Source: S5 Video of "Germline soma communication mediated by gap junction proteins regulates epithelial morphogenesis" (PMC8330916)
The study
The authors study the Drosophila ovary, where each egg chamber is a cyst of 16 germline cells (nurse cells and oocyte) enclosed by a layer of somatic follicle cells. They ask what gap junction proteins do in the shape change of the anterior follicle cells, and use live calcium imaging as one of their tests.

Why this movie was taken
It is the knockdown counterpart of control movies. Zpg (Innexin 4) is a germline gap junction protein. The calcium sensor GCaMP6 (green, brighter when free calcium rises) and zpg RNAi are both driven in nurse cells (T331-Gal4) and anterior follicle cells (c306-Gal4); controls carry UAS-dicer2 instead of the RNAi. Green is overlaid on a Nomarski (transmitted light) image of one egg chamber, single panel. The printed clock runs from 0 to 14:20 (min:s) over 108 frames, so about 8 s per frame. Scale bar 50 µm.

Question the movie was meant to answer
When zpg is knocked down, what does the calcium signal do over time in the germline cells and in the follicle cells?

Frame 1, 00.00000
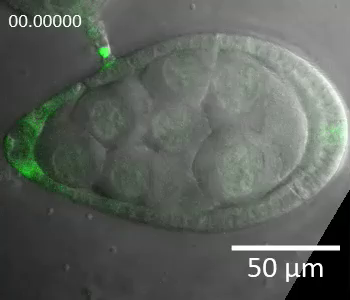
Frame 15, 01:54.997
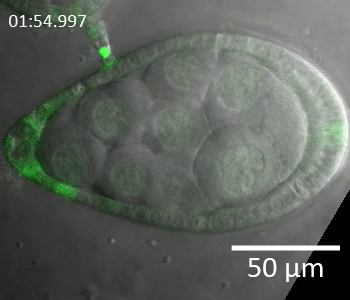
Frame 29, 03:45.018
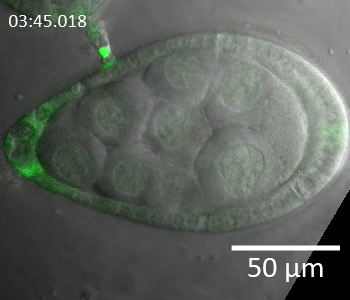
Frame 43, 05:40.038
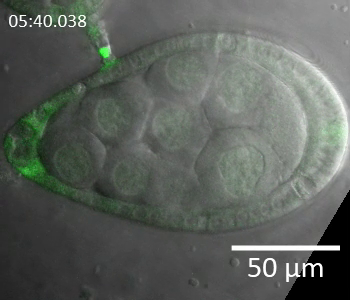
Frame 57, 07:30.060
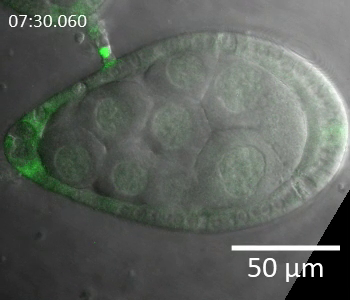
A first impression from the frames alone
Germline shows no visible calcium event while adjoining follicle cells remain active. Frames: no nurse cell brightens in 14 min, even beside the tip and flank cells as they fire. According to the earlier summary, nurse cells in control movies with the same drivers fire repeatedly. Inference: Zpg may be needed to start or synchronise germline calcium activity, not merely to pass it between cells, since even isolated single-nurse-cell flashes are absent. Dim resting sensor is the main caveat.

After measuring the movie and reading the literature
Nurse cells silent, but perhaps without visible sensor
In the one filmed fly egg chamber with the germline gap-junction gene zpg knocked down, none of seven nurse cells flashes, as the paper already says; but their resting sensor glow is nearly gone too, so the movie cannot tell silent calcium from missing sensor.

The key test, whether these nurse cells hold working sensor, was not done in the parts of the paper I read and cannot be done from the movie. There is one knockdown movie, so repetition is untestable.

The first reader saw that the germline of a zpg-knockdown egg chamber stays dark for 14 minutes while follicle cells fire, and inferred that Zpg may be needed to start germline calcium activity.

The observation holds for this chamber. None of 7 nurse cells in the focal plane exceeds its median by more than 19%, whereas 16 of 17 nurse cells in the three movies without the RNAi pass 25%. One S4 cell stays quiet, so a single silent cell would mean little; seven silent together is different. Artificial events added to the real pixels are found in 135 of 140 trials at 1.4x and all at 1.6x, but in only 17 of 140 at 1.2x. In the same movie a tip follicle cell triples at frame 61, a flank cell triples at frame 18 and fires again near frame 72, and a stalk cell lights up near frame 85. Nurse cell strips beside the firing cells hardly move.

The cause is untested. The germline has also lost most of its resting glow: tile median 6 against 51-114. Six of 7 nurse cells are no brighter than lateral follicle cells of the same chamber outside the bright driver areas; one is brighter, and so are several nuclei. So sensor may be weak rather than absent. Tip follicle cells are not dimmer than in two controls, which argues against a lower display gain, and the glowing cells resemble the c306 driver alone (S7D). I infer that too little sensor is the likelier reason for the silence. Against this, the stated genotype includes the germline driver, and driver plus RNAi gives phenotypes in fixed chambers. A real fall in resting calcium would look the same. A nuclear excess over cytoplasm looked telling, but one control pair showed it too, so I do not use it.

The paper already reports all this: zpg RNAi "completely obliterated calcium flux in all the nurse cells including the basal germline fluorescence", with Zpg acting in "initiation and modulation". Fig 8C shows this chamber and the S5 caption repeats it. Figs 7 and 9 add localisation, genetics and a model, not germline calcium data. The searches found nothing closer.

Verdict: a real observation in one chamber, already published, with an interpretation that this movie cannot decide. What is left is a measured caveat. Interest is low.

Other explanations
1. Zpg is needed to start germline calcium activity and keep resting calcium up (paper and first reader), about 30%. For: flashes and baseline lost together; 16 of 17 cells in movies without RNAi flash. Against: 1 chamber, no sensor-level control, no rescue; nothing shows cause.
2. Chance quiet spell, plane or stage, about 8%. For: 1 of 17 control cells stays quiet and late S4 is quieter. Against: 0 of 7 cells over 14 min, and it leaves the lost baseline unexplained.
3. Zpg only passes calcium between cells, about 4%. It predicts single-cell flashes; none seen, but a blind sensor would hide them.
4. Lower display gain, about 2%: follicle and stalk cells are bright in the same frames.
5. Missing dicer2, about 1%: S4's stated genotype also lacks it and its nurse cells are bright and flash.

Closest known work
Nearest: PMC8330916 (source, opened), same movie and same claim. Left as new: only the measured size of the lost baseline and the sensitivity test.
PMC5256874 (opened by passages): same group, GCaMP6m in follicle cells, Inx2 knockdown lowers follicle flux; suggests Inx4 as germline partner; no nurse cell knockdown imaging in the passages read.
PMC2631599 (opened by passages): Inx4 in nurse cell membranes; Inx2 but not Inx4 antibodies cut oocyte dye coupling; no calcium imaging.
PMC5972414 (opened by passages): UASt transgenes are silenced by piRNAs in the female germline; bears on the sensor caveat, though that this GCaMP6m line is UASt-type is from memory and control germline is bright.
PMC9578636 (opened by search words): Zpg in testis; no calcium imaging in the passages returned.
PMC8496311 (opened by passages): Inx2 in stretched cells; no nurse cell calcium in the passages read.

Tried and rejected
Lower display gain; bleaching, repeats, splices; missed flashes of 1.4x or more (injection); response beside firing follicle cells; dicer2 (S4). My first draft said nurse cells are no brighter than cells without sensor; a check narrows this to 6 of 7 whole cells, with nuclei often above. The nucleus/cytoplasm contrast was dropped as evidence. Searches found nothing closer than the source.

